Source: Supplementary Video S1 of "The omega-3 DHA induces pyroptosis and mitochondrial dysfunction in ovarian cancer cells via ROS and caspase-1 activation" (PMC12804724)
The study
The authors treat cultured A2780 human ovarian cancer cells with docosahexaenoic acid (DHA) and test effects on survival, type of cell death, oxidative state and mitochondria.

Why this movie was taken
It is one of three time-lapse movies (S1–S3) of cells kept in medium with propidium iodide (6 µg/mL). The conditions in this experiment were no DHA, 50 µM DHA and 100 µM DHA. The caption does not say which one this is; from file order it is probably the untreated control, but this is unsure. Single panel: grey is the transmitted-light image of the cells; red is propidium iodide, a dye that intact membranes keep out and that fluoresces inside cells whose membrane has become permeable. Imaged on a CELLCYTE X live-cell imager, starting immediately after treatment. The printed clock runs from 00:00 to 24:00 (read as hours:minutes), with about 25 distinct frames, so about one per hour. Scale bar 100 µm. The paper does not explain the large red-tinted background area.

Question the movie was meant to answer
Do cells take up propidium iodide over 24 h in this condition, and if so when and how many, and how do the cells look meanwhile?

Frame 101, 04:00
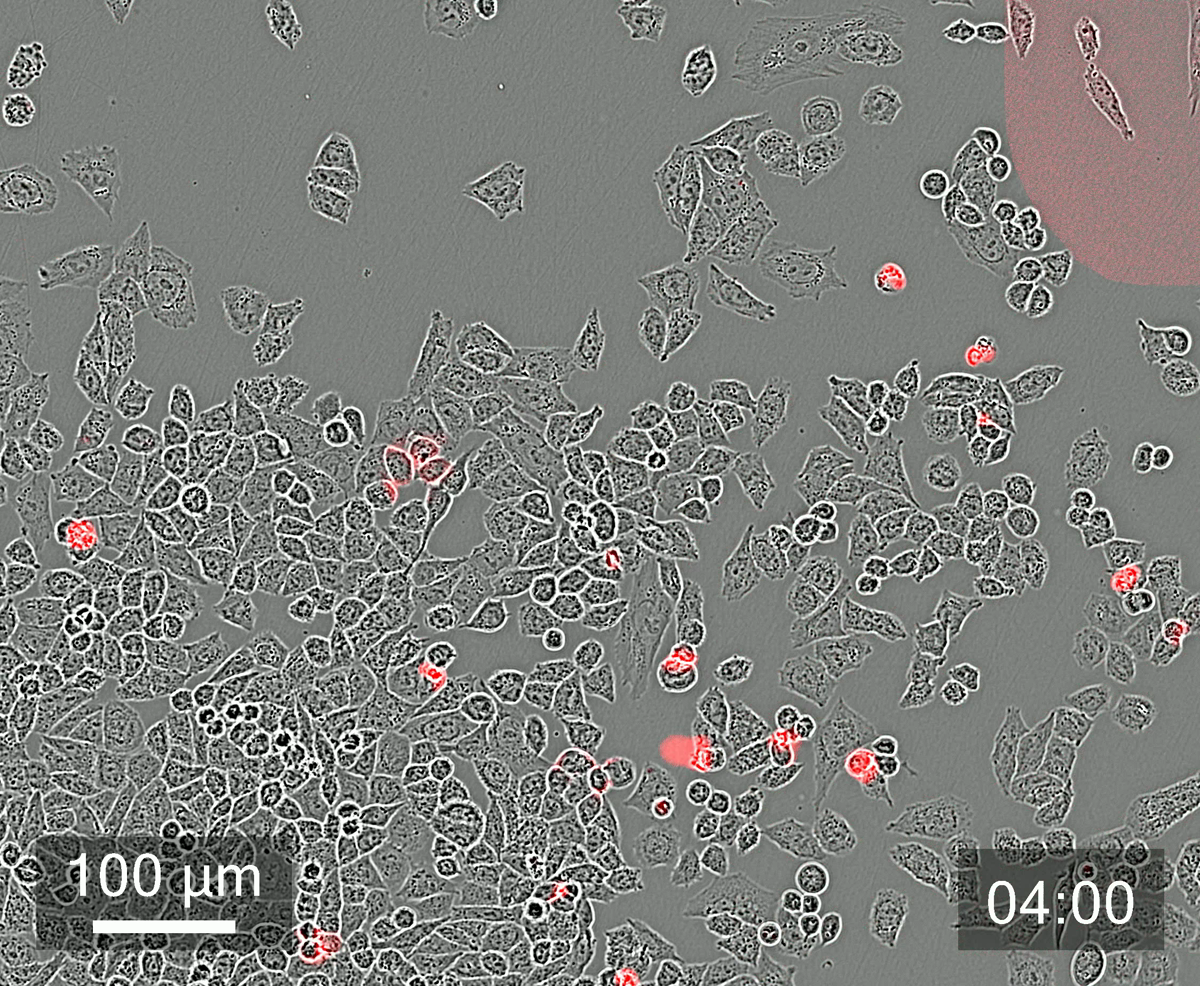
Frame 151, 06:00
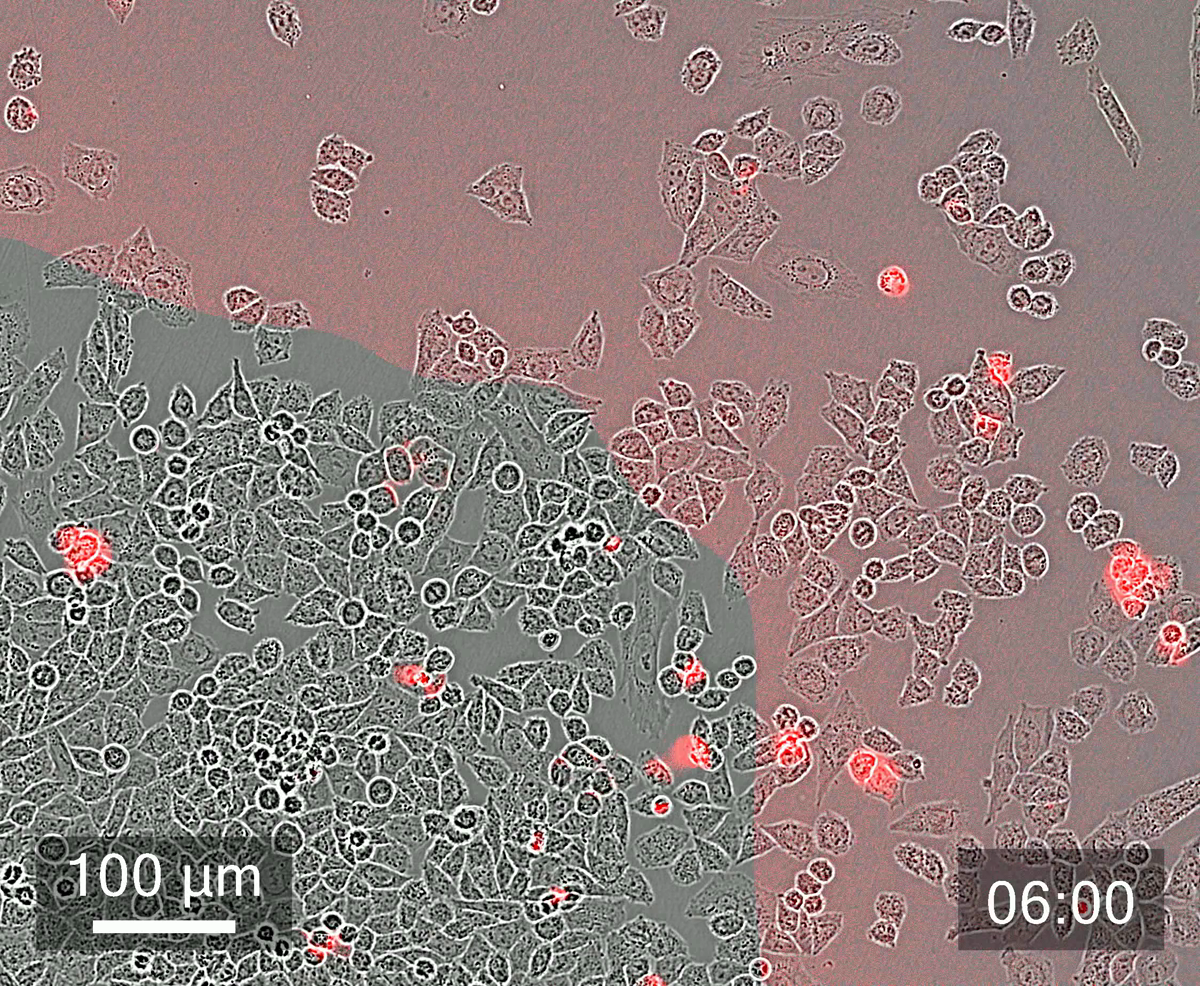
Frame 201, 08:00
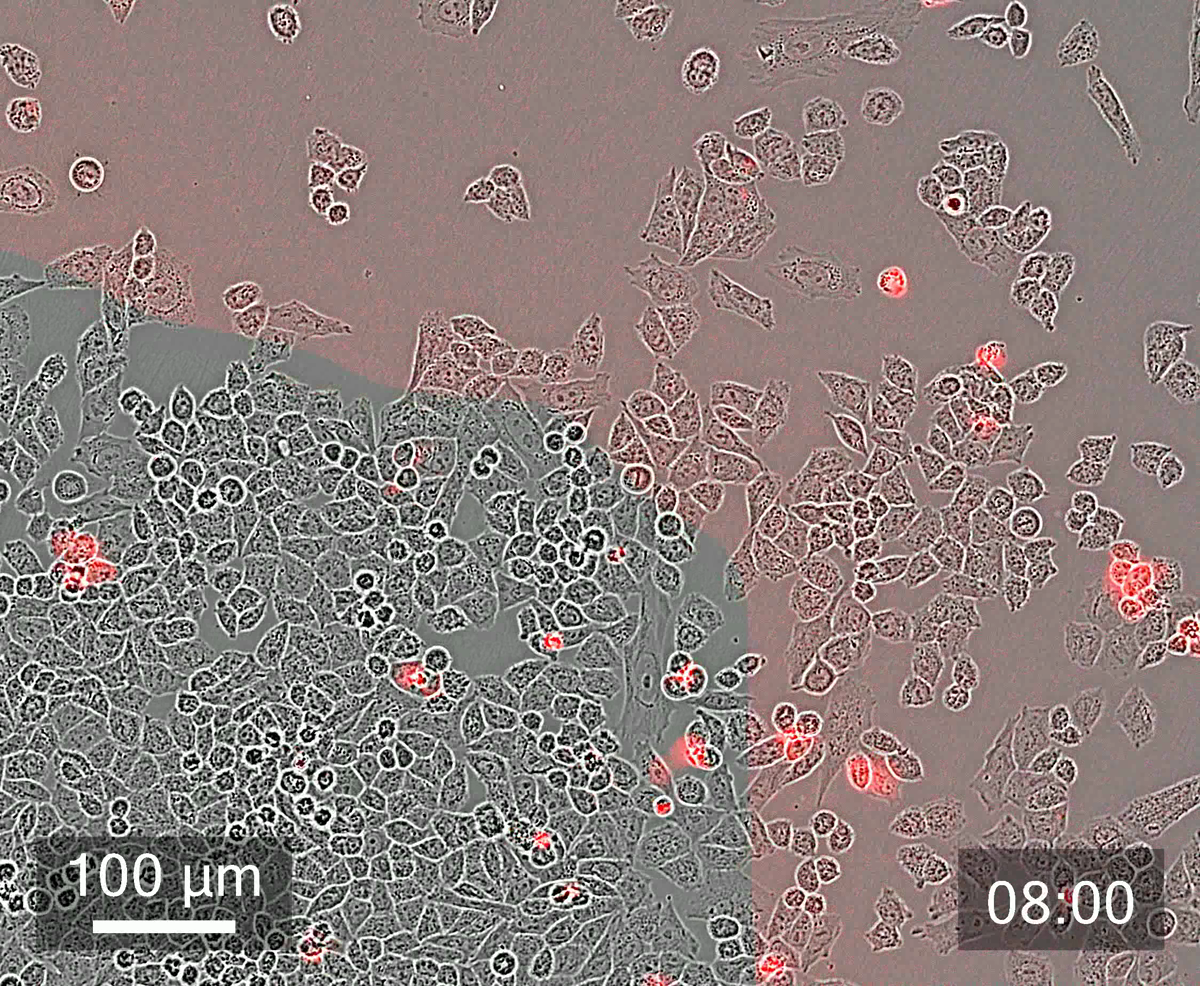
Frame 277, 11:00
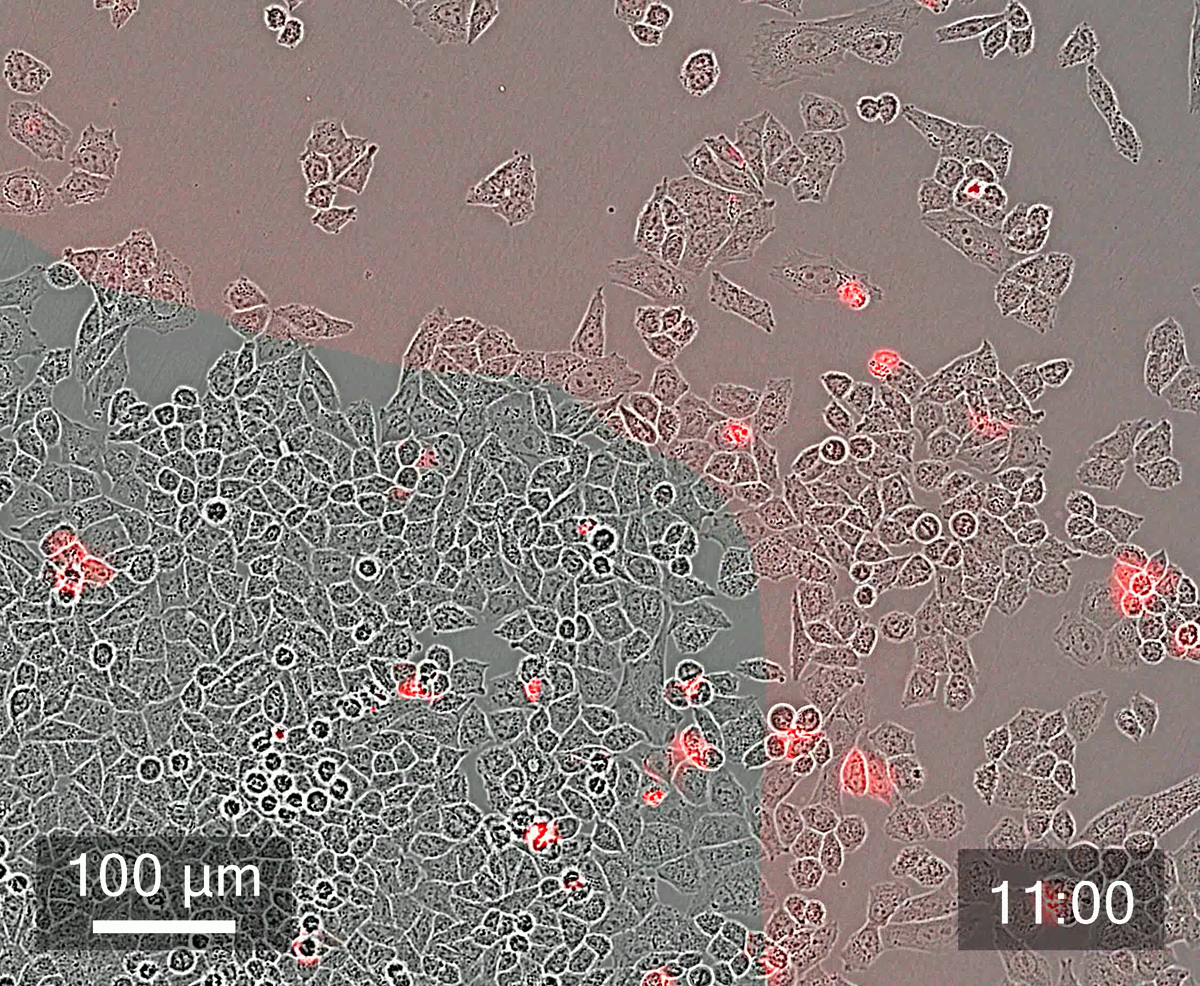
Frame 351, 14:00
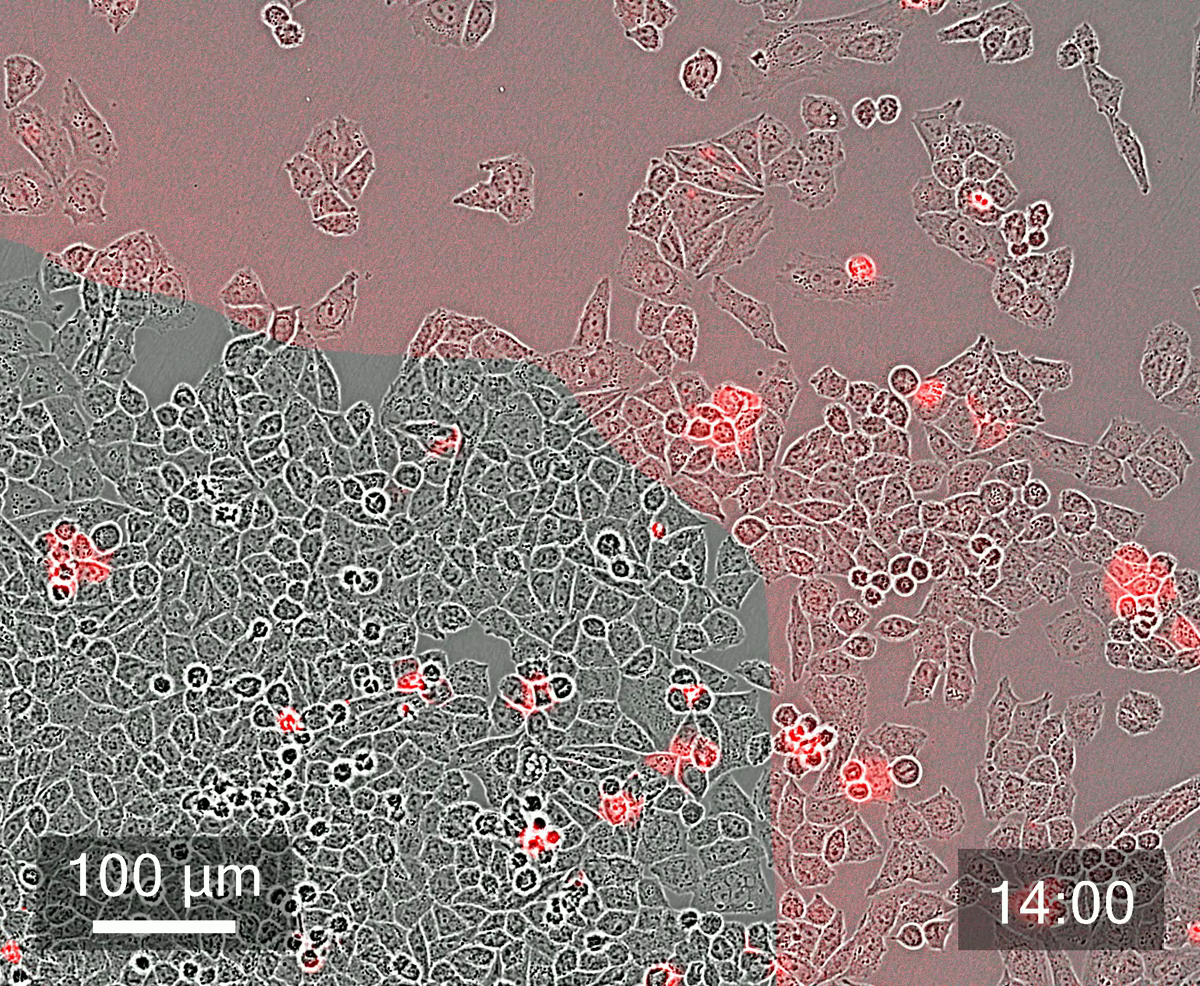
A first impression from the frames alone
In one patch the round cells gather before the dye-positive core appears. In the frames, one patch already holds a crowd of dye-free round cells at 04:00-08:00, while a bright propidium iodide core becomes obvious there only around 13:00-14:00. In a second patch a small stained speck is present by about 08:00-10:00 and the round cells build up around it afterwards. The notes suggest that sticky DNA from dead cells traps the round cells. The first patch reverses that order, so piled-up or detached cells may be where death starts, for example by loss of adhesion. It is known that detached epithelial-derived cells can die from lost anchorage. That this happens here is inference.

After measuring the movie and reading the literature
Round-cell patch held faint dye from start
In an untreated ovarian cancer cell culture, a patch where round cells seemed to gather hours before any death already held faint death-dye in the hour the crowd formed, and probably a shrunken dying cell before that, so there is no good evidence that crowding came before death.

First, what went against my own reading: I could not show that crowds generally follow dye, and the earlier dying body was identified by eye, not by a blind or automatic test.

The first reader saw a crowd of round, dye-free cells deep in the sheet at 4-8 h and a bright dye core there only at 13-14 h, and suggested that piling up or lost adhesion precedes death. The crowd is real: 0-2 round cells within 37 µm at 0-4 h, 9 at 5 h and 14 at 7 h. The late bright core is real too. The patch, however, was not dye-free. Red signal is zero through 4 h and present in each of the 4 later hours, 5-8 h, as a small dark-red speck. Crowd and dye thus appear in the same hourly image.

Something was probably dying earlier. A condensed, refractile body with granules is visible in 4 of 4 images from 1 to 4 h near where dye appears. Linking these sightings is inference. An automatic brightness search around the dye position gave only the 75th, 76th and 95th percentile. The second patch shows a condensed body at 4 h, dye at 5 h and a crowd from 10 h, and 3 of 3 hand-picked S2 sites show fragmented bodies before dye.

Does crowding precede dye elsewhere? In S1, no: at 7 strict onsets without patch 1, round cells before dye match random sheet positions (p = 0.41-0.65), although one of the 7 is invalid because of the tint. After dye, only +4 h is nominally raised (p = 0.027, 10 lags). S3 shows no excess at 58 onsets. S2 shows a weak excess before dye at 25 onsets (p = 0.042 at 1 of 6 lags) and none after, the one result that leans towards the first reader, in a probably treated culture.

One core, at 16 h, does arise inside an existing crowd. With round cells rising everywhere and dye in that patch for 11 h, a single event cannot separate cause from overlap.

The source paper does not discuss this; its Fig. 2B drops the transmitted light. Other figures opened concern other assays or bulk dye. The nearest paper opened, PMC6137025, finds that ovarian cancer clusters mostly resist detachment death.

Seen: crowd, early faint dye, late bright core. Inferred: one dying cell preceding them. Untested: why round cells collect. DNase, a caspase reporter and raw 5-10 minute imaging would decide.

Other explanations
1. Loss of adhesion or piling up starts death. For: 1 core (16:00) arises inside a crowd; S2 has a weak excess before dye (p = 0.042 at 1 of 6 lags, N = 25). Against: S1 shows no excess before dye (N = 7 and 8) and S3 none (N = 58); patch 1 held dye from 05:00. S2 is probably DHA-treated, where rounding can itself be part of dying. About 15% for patch 1's first core, about 25% for the second. Untested: no caspase reporter, z-stack or adhesion measure.
2. Chance overlap of crowds and deaths: round cells rise over the whole sheet (0.7 to about 5 per 37 µm circle). Best account of the second core and of most onsets. Against for patch 1: 3-7 times the sheet average at 5-9 h, but the patch was chosen because it was crowded.
3. Display: weak red may be clipped in the grey area, so true dye onset may be before 05:00. Not excluded; it would weaken the reversed order further.
4. Rounding for division: some early round cells look like dividing pairs; not separable at 1 h.

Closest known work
PMC6137025 (opened, passages), the nearest: epithelial ovarian cancer cells (OV90, OVCAR3) spontaneously detach singly or in clusters; 84-89% of detaching single cells undergo apoptosis, most clusters survive, and a few live clusters hold one dead cell. Same: mostly live clusters with a dead member, untreated ovarian cancer cells. Differs: 3D organoids, caspase reporter, other lines; clusters protect, opposite to the first reader's idea. Left as new: nothing established; only 1 core arising in a crowd.
PMC6121671 and PMC5293257 (not opened): cancer cells adhere to neutrophil extracellular DNA traps; only a lead for the sticky-DNA idea.
PMC12956021 and PMC7862473 (not opened): anoikis resistance in ovarian cancer; background.
Dye entry after shrinkage and blebbing (secondary necrosis) is established knowledge; searched, no matching paper opened.

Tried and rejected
- Crowd generally follows dye: my first analysis (8 onsets: +3 h p = 0.007, +4 h p = 0.001) leaned on patch 1 and one invalid site; without patch 1 only +4 h stays nominal (p = 0.027), and S2 and S3 do not show it. Dropped as a general claim.
- Loose onset set (102 field-wide, 21 dense) included tinted and false sites; ratios 1.2-1.7 before and 0.9-1.4 after, no clear order.
- Brightness as an automatic marker of a dying body: not distinctive, 1 of 8 sites.
- First three-movie run gave no output; replaced by a check.
- Drift or splicing: drift at most 4 px.
- The detector also picks some flat or dividing cells. S2 and S3 controls were a 90-200 px annulus, which partly leaves the sheet.

